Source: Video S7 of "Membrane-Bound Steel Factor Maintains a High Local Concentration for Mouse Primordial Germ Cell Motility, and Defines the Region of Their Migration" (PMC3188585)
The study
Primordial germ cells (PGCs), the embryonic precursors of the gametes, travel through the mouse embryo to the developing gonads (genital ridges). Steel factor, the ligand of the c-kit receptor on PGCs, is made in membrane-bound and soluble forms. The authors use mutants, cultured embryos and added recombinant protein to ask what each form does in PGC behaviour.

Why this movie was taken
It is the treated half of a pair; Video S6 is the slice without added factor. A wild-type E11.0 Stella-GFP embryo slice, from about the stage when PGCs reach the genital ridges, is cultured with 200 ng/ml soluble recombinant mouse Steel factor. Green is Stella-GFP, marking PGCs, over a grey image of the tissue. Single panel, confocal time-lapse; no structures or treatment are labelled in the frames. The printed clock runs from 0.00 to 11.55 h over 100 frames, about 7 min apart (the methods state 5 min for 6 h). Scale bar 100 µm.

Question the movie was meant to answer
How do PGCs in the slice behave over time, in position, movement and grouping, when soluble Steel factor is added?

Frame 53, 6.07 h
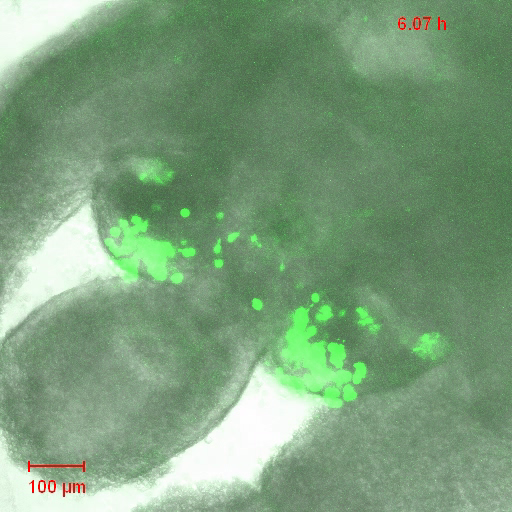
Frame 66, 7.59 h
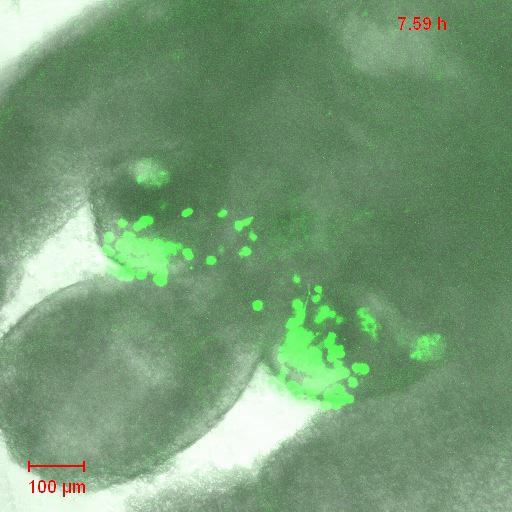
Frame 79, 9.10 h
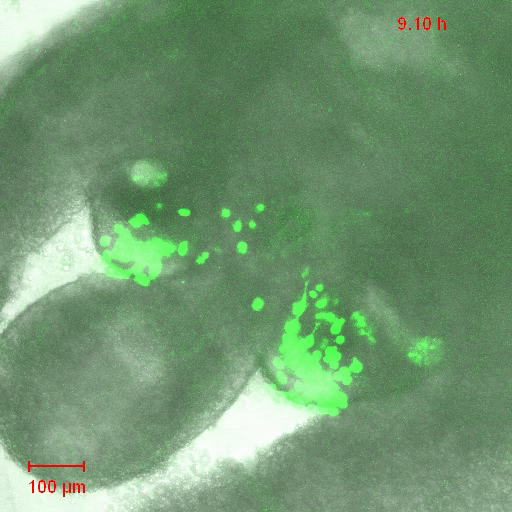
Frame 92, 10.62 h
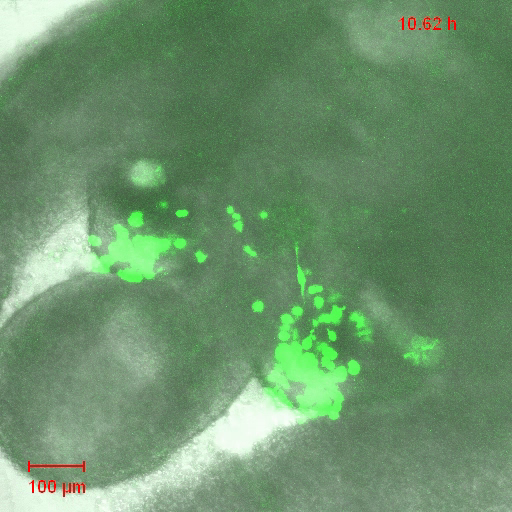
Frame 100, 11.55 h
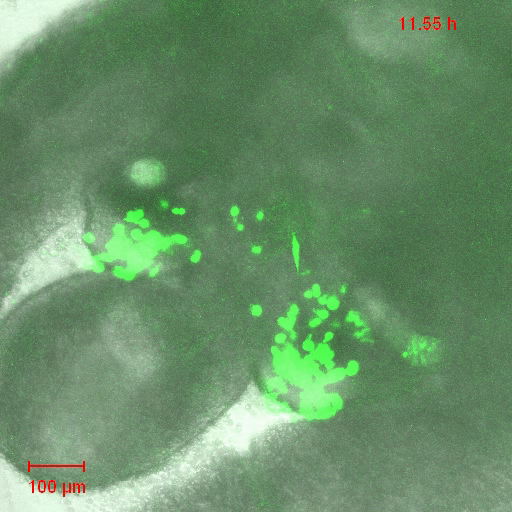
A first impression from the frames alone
One PGC leaves a colonized ridge as a very long, straight spindle, unlike every other motile PGC in the slice. Seen: from about 8.6 h the cell extends a dorsal process, detaches by about 9.8 h and moves on. Near 10.9 h, body plus process span roughly 100 µm, while the other roaming PGCs stay round or are only briefly elongated over a few tens of µm. The process is nearly straight and its tip reaches the edge of the former aortic lumen. The body covers about 50 µm in the last hour, several times the roughly 15 µm/h of the tracked isolated cells. Known: PGCs normally accumulate in the ridge at this stage, and soluble Kit ligand can elongate cultured PGCs. Inference: this may be a distinct mode of movement, such as guidance along a vessel, nerve fibre or matrix strand, or a rare cell that responds strongly to the factor. It could also be two cells end to end, or a cell that has changed identity. Because only one cell does this, uniform ligand alone does not explain it.

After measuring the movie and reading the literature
One germ cell stretches out leaving the gonad
In one mouse embryo slice given extra Steel factor, one green germ cell left the cluster in the developing gonad as a thin spindle that reached about 100 µm, pushing a straight process ahead and then moving its body up behind it; whether the factor caused this is untested.

Three things cannot be tested here: whether Steel factor caused this behaviour, whether the cell is still a germ cell, and whether it follows a track. There is one treated slice, one untreated slice and one GFP channel.

Mouse germ cells normally stop in the genital ridges at about this stage and clump. With soluble Steel factor, the authors report, some leave again. The first reader singled out one that leaves as a very long spindle.

That cell is real. It separates from the dorsal end of the second ridge's cluster by frame 85. It is at first about 45 µm long. Between frames 91 and 96 its tip moves 44-63 µm, depending on threshold, while its body moves about 17 µm, giving a total length near 100 µm. Then the tip nearly stops and the body follows by about 33 µm. This order holds at four thresholds. The body travels about 51 µm in the last hour, well above local drift. One dominant width peak and a single-cell-scale volume argue against two cells end to end. The tip ends in the haze of the collapsed aorta.

The uniqueness claim shrinks under measurement. Length does set it apart: 1 of 10 central tracks exceeds 53 µm. Speed does not: other roamers reach 30-45 µm/h, and the paper's E7.5 cells average about 30 µm/h with higher maxima. Having a process does not: one of about 50 µm grew from the same ridge tip at frames 60-67 and withdrew. Nor does coupling of shape to later displacement distinguish it from nine other tracks, although that test is weak. The untreated slice shows no such spindle or exit, but that is 0 of 1 slice against 1 of 1.

The best reading is therefore an extreme of ordinary protrusive germ cell migration. Live mouse germ cells at E7.5-E9.5 extend long actin-rich protrusions and lengthen then shorten, and soluble Steel factor elongates cultured ones. Guidance along a fibre or vessel stays possible because the path is straight and an earlier process took nearly the same line, but nothing visible marks a track.

The paper reports the exits, and its Figure 6 treated 12-h panel shows the spindle without comment. What is left as new is the length and tip-then-body order of one cell leaving a colonised ridge. Blind counts of exits and cell lengths in many slices, with nuclear, membrane and matrix markers, would settle it.

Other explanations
1. Contact guidance along an unseen fibre, vessel or nerve. For: straight path, end in aortic haze, an earlier process from the same tip in nearly the same direction. Against: no track visible in grey; a polarised cell can be straight unaided. About 0.2, and it could also explain straightness within the best explanation.
2. Two cells end to end. Against: one dominant width peak, single-cell-scale volume; the dim round neighbour stays behind. For: volume is at or slightly above the top of the round-cell range, and no nuclear marker. About 0.04.
3. Changed identity or a GFP-positive somatic cell. For: fibroblast-like shape. Against: comes continuously out of the PGC column with similar brightness. Untestable. About 0.05.
4. Passive stretching or drift as the aorta collapses. For: faint bands drift about 7 µm/h in the same direction. Against: local shift about 2 px, body 51 µm, tip and body alternate. About 0.02.
5. Focus or threshold artefact. For: tip position and leap time change with threshold; part of the process may come into focus. Against: body displacement and order hold at all four thresholds. About 0.04.

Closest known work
Nearest: PMC12998503 (opened, passages): live E7.5-E9.5 mouse PGCs extend long actin-rich protrusions, cycle between lengthening and shortening, and squeeze out of hindgut endoderm. Same: protrusive mode. Differs: pre-gonadal stage, normal migration, no added ligand.
PMC3245308 (opened, passages): soluble SCF makes isolated PGCs ellipsoid with filopodia (mean elongation index 0.044 to 0.088 at 7 h, 0.169 at 20 h). Same: ligand and elongation. Differs: culture, earlier stage, milder shape.
PMC3188585 (opened, source): same movie, reports exit of some PGCs.
PMC8682768: abstract only (abnormal PGC migration and Rac1). Farini et al. is known here only through citation in PMC3245308.
Left as new: the roughly 100 µm spindle and tip-then-body order in one cell leaving an already colonised ridge.

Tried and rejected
Speed as the distinguishing feature: rejected (Fig. 5). Distinct mode by shape-displacement correlation: not supported. A 31-µm tip leap in one 7-min step, from a single threshold in a check: dropped, since its size and frame change with threshold. Repeated strides: not claimed; only one large cycle is measured. Two cells end to end: unlikely. Repeated frames and drift: frame differences even at 6.6-7.0, drift small. Component length and widest-row measures failed through merging with neighbours and were replaced. One script printed nothing (rerun as). E7.5 movies as shape controls: dominated by tissue-edge glow. Searches for nerve-guided or ridge-exiting PGCs found no match.

